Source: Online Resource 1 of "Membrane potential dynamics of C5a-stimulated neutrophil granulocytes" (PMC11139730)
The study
The authors isolate neutrophils from the bone marrow of healthy wild-type C57BL/6J mice, stimulate them with the chemoattractant C5a, with or without prior TNFα priming, and measure migration, production of reactive oxygen species, actin distribution and membrane potential.

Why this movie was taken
It belongs to the chemotaxis assay. Neutrophils are embedded in a 3D collagen I matrix in a fibronectin-coated channel slide and exposed to a C5a gradient at 37 °C. These appear to be the unprimed cells; the caption does not say so, but the companion movie is labelled TNFα-primed. Single panel, greyscale transmitted light, no fluorescent marker. The gradient is analysed along the vertical axis, with higher C5a apparently towards the top; the orientation is not marked in the frames. Images every 5 s for 30 min, after 10 min of incubation; the printed clock runs from 10:00 to 40:00 (min:s). Scale bar 50 µm.

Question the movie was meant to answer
How do neutrophils in a 3D matrix behave in a C5a gradient, in terms of speed and direction of movement?

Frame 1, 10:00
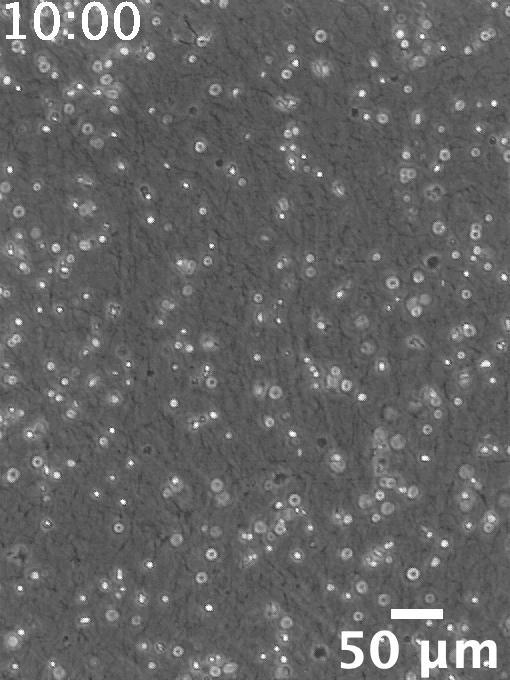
Mouse bone-marrow neutrophils are suspended here in a collagen I gel, a fibrous stand-in for the connective tissue they cross to reach infection. They sense C5a, a complement fragment, through the Gi-coupled receptor C5aR1. In other work, slightly higher receptor occupancy on one side biases PI3K and Rac signalling, so Arp2/3-driven actin pushes out a front while RhoA and myosin II contract the rear. In 3D matrices, leukocytes can squeeze through pores this way with little need for integrin adhesion. The experiment asks whether C5a makes these cells move, how fast, and whether they head up the gradient.

After 10 minutes of incubation, most neutrophils still look compact and round, without an obvious front or tail; a few are elongated or irregular and may already be polarised. They lie at several depths in the gel, so the switch between bright spots, rings and pale discs mostly reflects focus rather than different cell states. Some of the smallest bright bodies could be debris or other marrow cells. The fine dark texture between cells is probably collagen fibrils. Cells are spread over the whole field with no clear build-up towards the presumed C5a source, but one frame cannot tell resting cells from moving ones.

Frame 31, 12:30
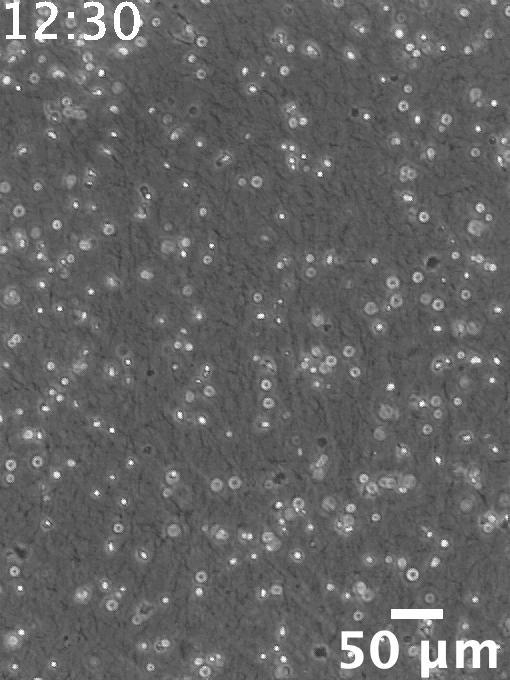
Part of the neutrophil population is already crawling through the collagen, and these cells already share a direction. Among cells followed across the whole field, 86 move at least 8 µm; 67 of them end nearer the presumed C5a source and only 8 clearly retreat. The displacement belongs to the cells and not the gel: dark marks in the matrix and many neighbouring cells keep their places. In the lower middle of the field, a pale, defocused cell shifts about 20 µm beside a stationary neighbour, roughly 8 µm/min, and sharpens as it goes, so it probably also climbs or sinks through the gel. Nearly round cells travel too, with short fronts and tails probably unresolved here.

The bias is stronger nearer the source, where about 86% of active one-minute steps gain ground, than in the far half (about 71%). A gradient still spreading could explain this; in one chemotaxis chamber it needed hours to settle (PMC3118187). Chemotaxis is likely but lacks a no-gradient control. Most other bodies hardly move and could be unresponsive, trapped, damaged or debris.

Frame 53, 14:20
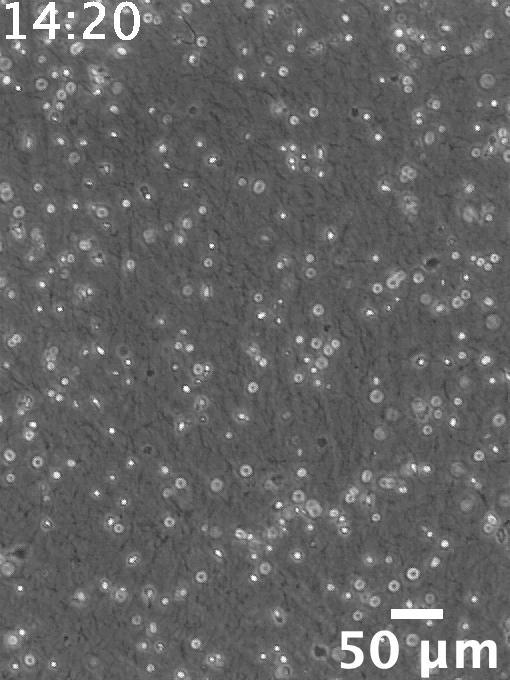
The neutrophils' shared bias toward the presumed C5a source persists but stays loose: 62 of 85 displaced cells end nearer the source, and 10 clearly retreat. In the centre of the field, three cells in a loose file each advance about 20 µm in 110 s, roughly 11 µm/min. The lead cell goes almost straight up and the others veer aside, a fan-out that fits independent crawling better than gel drift or flow.

Lower down, one of two adjacent round cells goes sideways, then turns toward the source, netting about 16 µm while its partner stays put. A front steered by C5aR1 signalling could turn this way, but so could a cell rounding a collagen obstacle.

The exceptions are vigorous. Just above the crowded cells in the lower middle, one neutrophil crawls about 31 µm diagonally away from the source (17 µm/min), and two farther right retreat about 20–25 µm. In the half farther from the source, only about three active steps in five gain ground, so steering there is probably weaker than motility. No build-up is visible, and many cells remain stationary.

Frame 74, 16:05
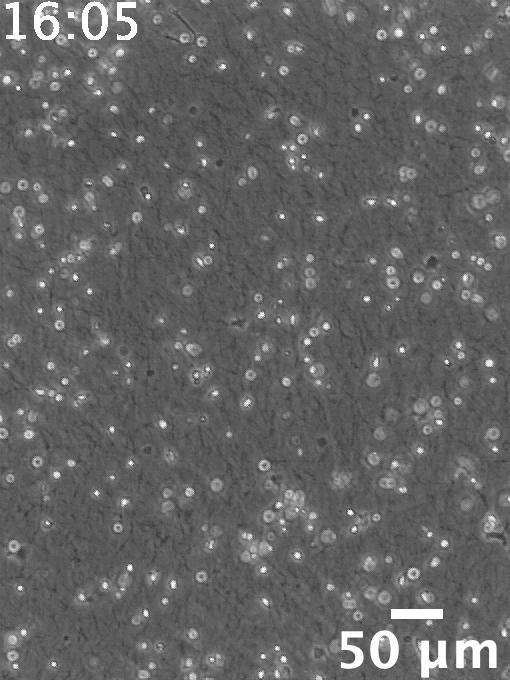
The neutrophils keep crawling, and the majority still advance toward the presumed C5a source while individual routes vary: 71 of 90 displaced cells end nearer it and 6 clearly retreat. In the middle of the field, one cell nets about 15 µm in 105 s and stretches out on the way, as if squeezing through a pore. Another climbs about 12 µm, mostly in the first minute, then nearly stalls. The cell I saw turn toward the source has slid about 18 µm, mainly sideways.

Below them, two cells move away from the source. One large pale cell covers about 30 µm (17 µm/min), and another joins a loose cluster after about 25 µm. The cue is therefore a population bias that single cells can override.

Pore geometry, a locally shallow gradient or signals from neighbours could divert these cells. In other settings neutrophils recruit each other with LTB4, but cells overlapping at different depths would also look clustered. Many neutrophils still do not move.

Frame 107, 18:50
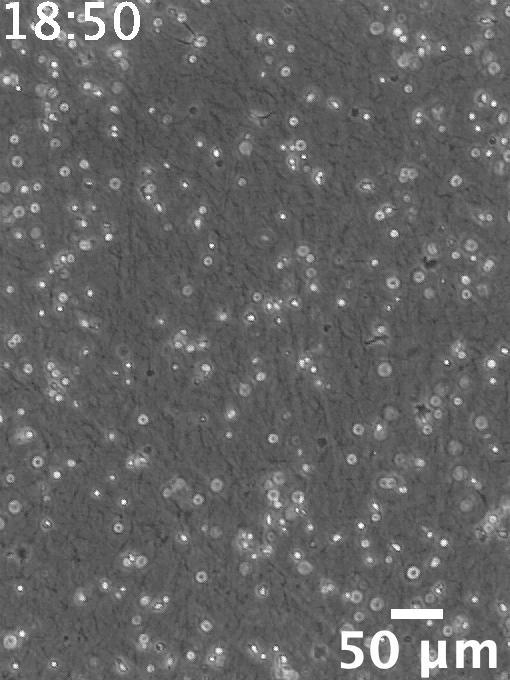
Individual neutrophils now show how long they can hold a direction, even against the shared bias: 59 of 73 displaced cells end nearer the presumed C5a source, yet neighbours can take opposite courses. Just above the crowded group in the lower middle of the field, a round cell climbs toward the source almost without pause, about 27 µm in 165 s (roughly 10 µm/min). About 100 µm away, a large pale cell, probably the one I saw descending before, travels another 37 µm away from the source. It begins near 18 µm/min, then bends sideways and slows to about half that speed.

Opposite courses so close together argue against bulk flow. They suggest that a stable front, probably maintained by feedback between PI3K and actin as in neutrophil-like HL-60 cells (PMC2518103), can for a while outweigh the directional cue, although pore layout could also steer the cells.

The lower loose cluster spreads out and its cells rearrange rather than accumulate, which weakens my LTB4 recruitment idea. Many neutrophils remain fixed, and no build-up toward the source is evident.

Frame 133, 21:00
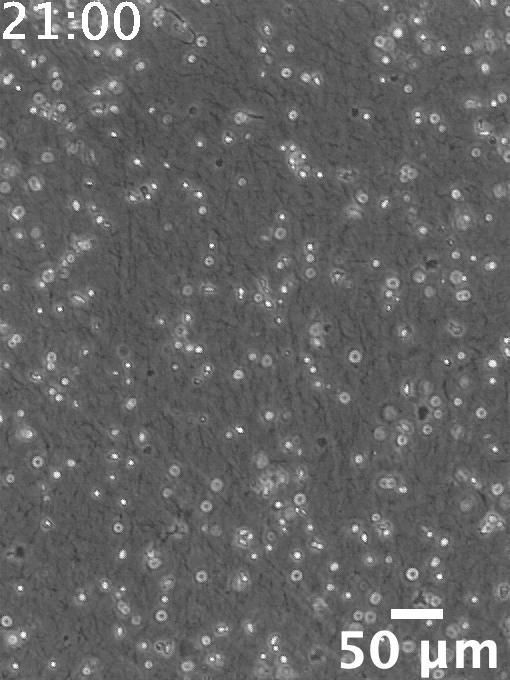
Neutrophils go on climbing toward the presumed C5a source: 60 of 75 displaced cells end nearer it, much as before. Right of the crowded group, one round cell covers about 33 µm at a nearly steady 15 µm/min. A pale neighbour travels almost as far but mostly sideways, sharpening as it moves through depth. Another leaves the upper edge of the crowded group, netting about 23 µm or more diagonally up the gradient.

The cell above that group, probably the one I saw climbing without pause, first advances only slowly for about 45 s. It then stretches and resumes in the same direction, gaining about 22 µm in all. Rear contraction may have freed it from a tight pore, with its polarity preserved or re-formed by the gradient.

At least one elongated cell below the fixed doublet still moves about 20 µm, mostly sideways and slightly away from the source, while the doublet and dark gel marks stay fixed, so drift cannot explain the climbing. No build-up at the source is evident.

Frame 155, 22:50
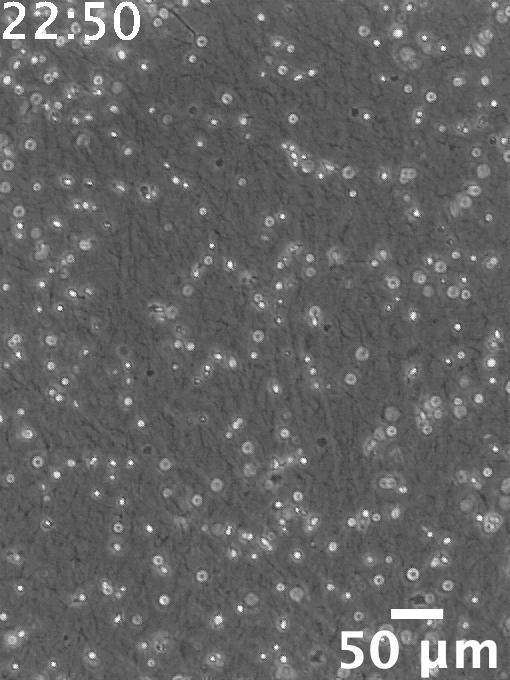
The neutrophils give their clearest sign yet of a shared bias: six cells I can follow in the lower half of the field all climb toward the presumed C5a source, netting 17–27 µm in 110 s (about 9–15 µm/min). Because they start far apart, signals from one neighbour are an unlikely common cause. C5aR1-biased polarity is the simpler explanation, though a hand-picked sample without a no-gradient control cannot prove it.

Progress differs between cells. The fastest climbs throughout, while one leaving a small group below the fixed doublet inches forward for about a minute, then accelerates to roughly 17 µm/min. That pattern fits clearing a tight pore or re-forming a front.

The bias is not absolute: a round cell near the bottom slides about 20 µm sideways and away from the source. The crowded group also loosens, and one cell leaves diagonally up the gradient, again arguing against swarm-like recruitment. Many neutrophils stay put, and none visibly accumulate at the source.

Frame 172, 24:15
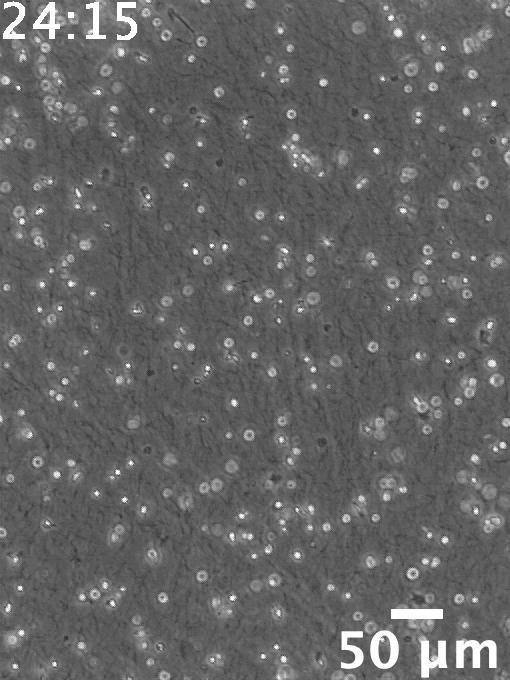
The climb toward the presumed C5a source continues, mostly as sustained crawling with pauses in a minority of neutrophils: of 44 cells that climb at least 12 µm, 11 pass through a half-minute slower than 5 µm/min. Right of centre, two round cells side by side both gain ground up the gradient but diverge: one covers about 22 µm (15 µm/min), the other about 12 µm (8 µm/min). Shared bias with separate paths fits each cell steering its own actin front along the C5aR1 signal, while pores set the detailed route.

Two more climbers, about 130 µm apart, start near 20 µm/min, slow sharply for about 30 s, then move on, netting 16–17 µm. They look drawn out at first and compact while slow, as if the rear contracts and a new front must form. Front–rear cycling or tight pores could both set such pauses.

Exceptions persist: one neutrophil leaves the crowded group almost purely sideways, about 13 µm. The doublet and gel marks stay fixed, so drift is not responsible. No convincing accumulation at the source is visible.

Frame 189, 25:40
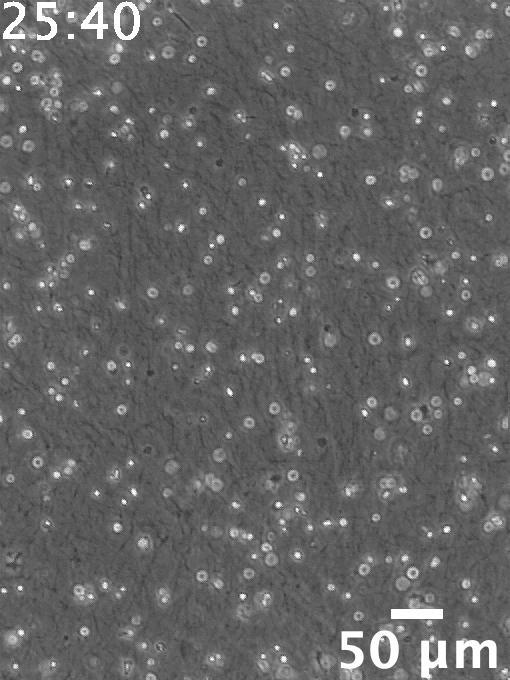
Neutrophils keep climbing toward the presumed C5a source, and the lower half of the field adds several well-separated tracks to that bias. Among those I can follow, the more active climbers net about 16–22 µm in 85 s (roughly 11–16 µm/min). Right of centre, two adjacent cells advance together, one about 20 µm and the other 16 µm, while a pale neighbour barely moves. That contrast excludes drift and suggests that responsiveness or local confinement differs even where C5a should be similar. The pair may share an easier path through the collagen.

Pausing is again the exception: nearly all climbers progress without a long stop, but one rests for nearly a minute and then gains about 8 µm in its last 30 s.

Two cells instead slip about 10–15 µm away from the source. A few others converge until they overlap, but without obvious recruitment from farther away, stacking in depth explains this as well as LTB4 signalling. No accumulation at the source is evident.

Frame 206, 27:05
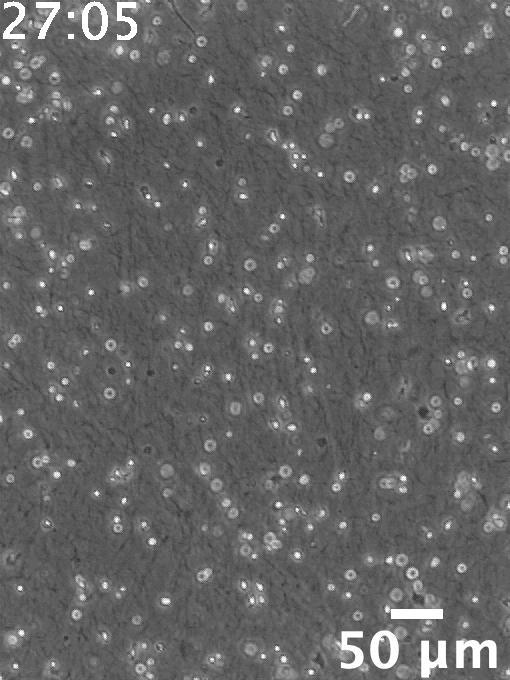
The neutrophils keep climbing toward the presumed C5a source, and several apparent clusters now prove to be cells passing at different depths. In the lower middle of the field, an unresolved group climbs and separates into at least three cells. Its leader gains about 24 µm in 85 s, advancing early, pausing, then moving again; the two below drift apart while climbing about 15 µm. Another blurred body nearby resolves into two in the last 30 s. Separation after overlap is more likely than division, since mature neutrophils are post-mitotic. Another cell crosses the fixed doublet diagonally. This further weakens recruitment by LTB4.

Two round neighbours left of the group advance along nearly parallel diagonal paths, about 18–19 µm each (13 µm/min), perhaps sharing local fibre alignment as well as the gradient cue.

Below the doublet, one cell instead slides about 16 µm almost purely sideways until it overlaps a stationary neighbour. True retreats are rare here: 67 of 72 displaced cells end nearer the source, so the bias is strong but still statistical, without obvious accumulation at the source.

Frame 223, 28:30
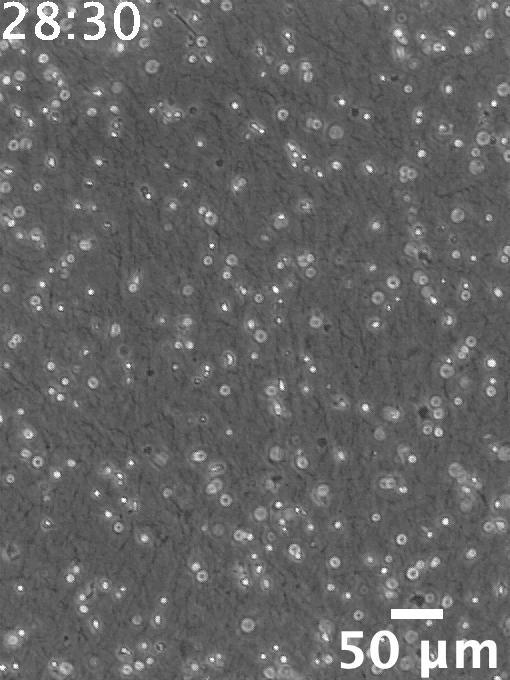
Most neutrophils I can follow still climb toward the presumed C5a source, but this interval gives some of the strongest exceptions. Lower right of centre, four round cells, including two neighbours, each net about 17–20 µm in 85 s (12–14 µm/min). Not far away, a blurred, pale cell crawls about 27 µm away from the source (near 19 µm/min) and sharpens. Wrong-way neutrophils are therefore not simply slow or weakly motile: their crawling machinery works, while steering by C5aR1 or access to pores probably differs.

The crowded group shows the same split. One cell leaves up the gradient, about 22 µm, while a neighbour slides about 21 µm sideways and slightly away until it overlaps a stationary cell. Left of the fixed doublet, two adjacent cells also part: one climbs about 19 µm, the other drifts 13 µm mostly sideways. Neighbours should sense similar C5a, so independent polarity or matrix layout explains this better than a local reversal of the gradient. No accumulation at the source is evident.

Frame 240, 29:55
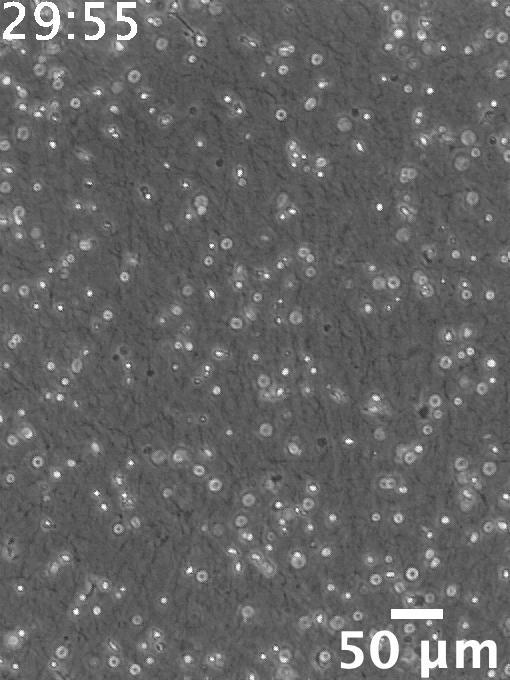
Neutrophils mostly keep climbing toward the presumed C5a source, but neighbours again choose different routes. In the lower middle of the field, a pale cell advances almost without pause, netting about 22–25 µm in 85 s (about 17 µm/min), while a nearby cell gains about 15 µm, briefly stretching and then rounding as it slows. That sequence fits protrusion followed by rear retraction, perhaps through a pore. Below the fixed doublet, another climbs about 20 µm.

Nearby, a blurred body resolves into separate cells: one slides about 17 µm, nearly all sideways, while a small bright companion hardly moves. In the crowded group, the round cell that had slid onto a stationary one passes over it and creeps about 10 µm away from the source, as a neighbour climbs about 13 µm. Such local splits again favour differences in polarity or matrix path over a reversed gradient.

Upper right of these cells, two neutrophils about 25 µm apart approach sideways until they overlap. Mutual attraction is possible, but crossing at different depths explains it equally well. No accumulation at the source is evident.

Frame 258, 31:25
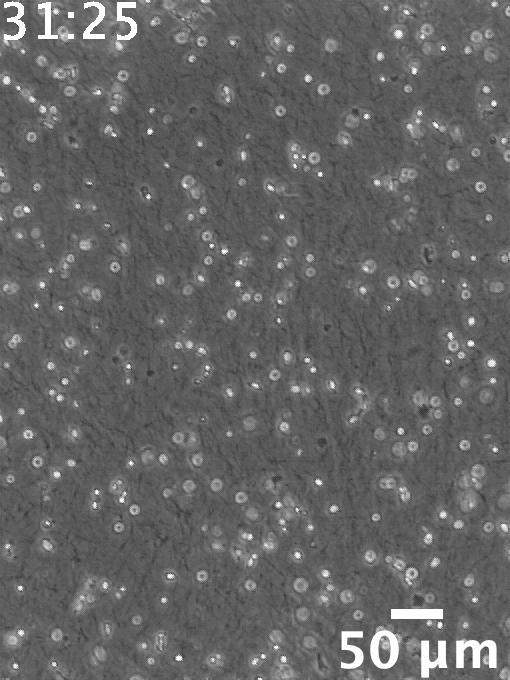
Opposite crawling directions coexist over tens of micrometres while the upward bias persists. In the lower middle of the field, the round neutrophil that passed over a stationary cell now emerges from it and retreats about 25 µm from the presumed C5a source in 90 s (near 17 µm/min), while the stationary cell does not move. Within about 80 µm, a round neutrophil climbs about 25 µm at a similar speed. This matched motility suggests that the wrong-way cell has intact force generation, and that steering or pore access differs. Its retreat spans two intervals, so its polarity is probably stable rather than briefly lost.

Higher up, one climber nets about 22 µm with only slight slowing. A bright neighbour first creeps for about 45 s, then stretches and accelerates, gaining about 20 µm overall, consistent with a front pulling through before the rear frees itself.

Another apparent single cell resolves into two as one moves about 20–25 µm sideways, more likely separation after overlap than division. The doublet and gel marks remain fixed, with no convincing build-up at the source.

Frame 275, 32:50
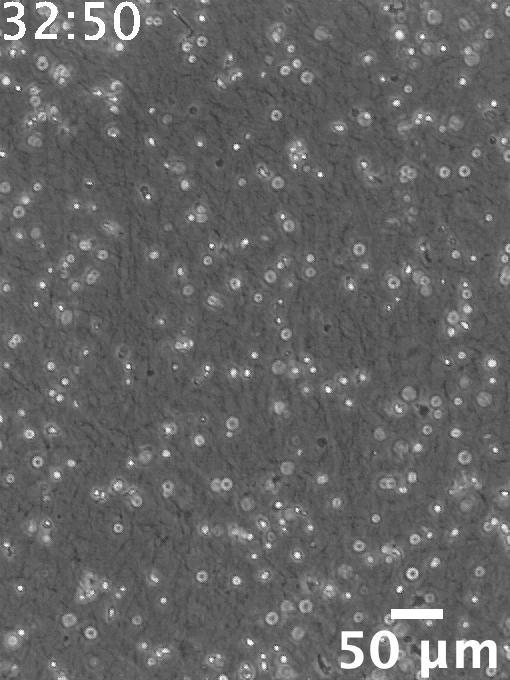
Some neutrophil fronts advance steadily against the shared direction, which fits a biased but loosely steered walk: 56 of 71 displaced cells end nearer the presumed C5a source. At the lower edge of the field, one pale cell climbs about 20 µm in 85 s (14 µm/min), while another roughly 45 µm away retreats about 20 µm and a third goes 15–20 µm, mainly sideways. The retreating cell is the one that emerged from the stationary cell; it has now gone about 56 µm away in just over four minutes, so this is maintained polarity or a downhill pore path rather than a brief stumble.

Above the crowded group, a cell stretches, rounds up and gains about 18 µm up the gradient, as its pale neighbour slides about 17 µm sideways. A pale cell emerging from that group climbs fastest, about 30 µm, slowing at the end.

To the group's upper left, one neutrophil moves about 20 µm diagonally until it touches or overlaps a stationary cell. A single encounter cannot separate attraction from chance. The doublet stays fixed, and no accumulation at the source is evident.

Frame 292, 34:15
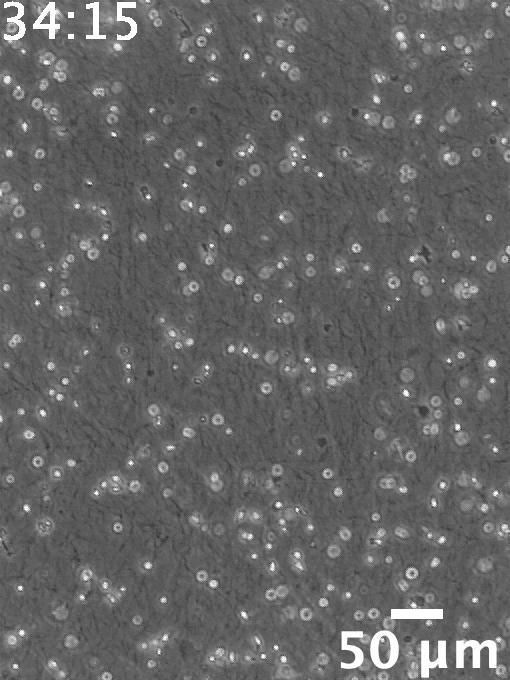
Most neutrophils I can follow still climb toward the presumed C5a source, usually with steady crawling. Below the crowded middle group, a blurred cell gains about 23 µm diagonally in 85 s (16 µm/min) and sharpens, so it also changes depth. Further down, two neighbours follow nearly parallel diagonals of 18 and 22 µm, which suits a shared gradient cue plus local fibre alignment. Right of the fixed doublet, one cell climbs about 20 µm.

Near the bottom, the long-retreating round cell slows, slipping only about 8 µm farther from the source while two neighbours climb, so polarity or pore access still differs locally.

The clearest new event is above: four separate cells draw together into a compact cluster. The lowest climbs about 26 µm into it as another moves about 13 µm sideways. LTB4 attraction is possible and deserves less dismissal than I gave it, but gradient-guided crawling into one area or overlap in depth explains it too. No accumulation at the source is evident.

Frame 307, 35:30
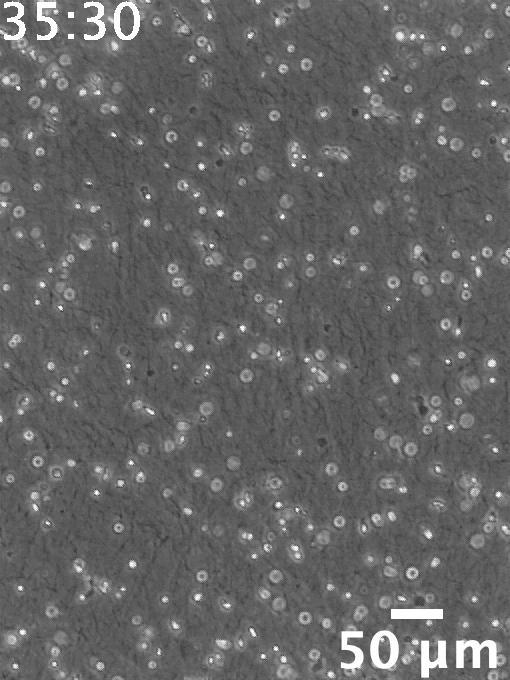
The compact clusters come apart within 75 s while the climb toward the presumed C5a source continues. Both the middle group and the one near the right side loosen as their cells spread, so the brief gathering I described last time looks more like crossing paths than sustained LTB4 recruitment, though transient attraction remains possible.

To their left, neutrophils climb in a loose diagonal file. The follower gains about 22 µm (near 18 µm/min), while a cell ahead nearly stalls for 50 s, so the file shortens. A shared easy route through the collagen could produce this without chemical relay.

Steering still varies locally. Below, one member of a pair retreats about 20 µm diagonally at roughly 16 µm/min while its partner stays put, which rules out drift and suggests intact motility with a weakly aligned front or a downhill pore path. Another cell moves about 22 µm, mostly sideways. No accumulation at the source is evident.

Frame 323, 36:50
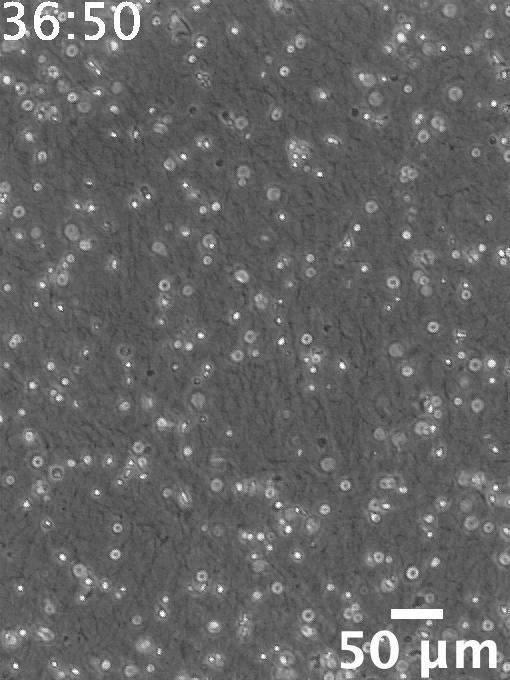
Neutrophil climbing toward the presumed C5a source dominates the tracks I can follow in the lower middle of the field. The most persistent climber gains about 23 µm in 80 s (17 µm/min). Below the crowded group, a pale cell travels about 19 µm diagonally and defocuses, so it probably also changes depth. A bright body separates into two cells: one climbs about 20 µm while its partner stays put, again excluding drift and suggesting that confinement or responsiveness differs between neighbours.

Right of the first climber, another pale neutrophil moves about 15 µm mainly sideways, appearing flattened across the gradient for nearly a minute. It may be squeezing between collagen fibres, although defocus could exaggerate that shape.

Nearby, a blurred body resolves into cells that line up with others in a row. One apparently slips about 10 µm away from the source, so these cells need not share a destination. No accumulation at the source is evident.

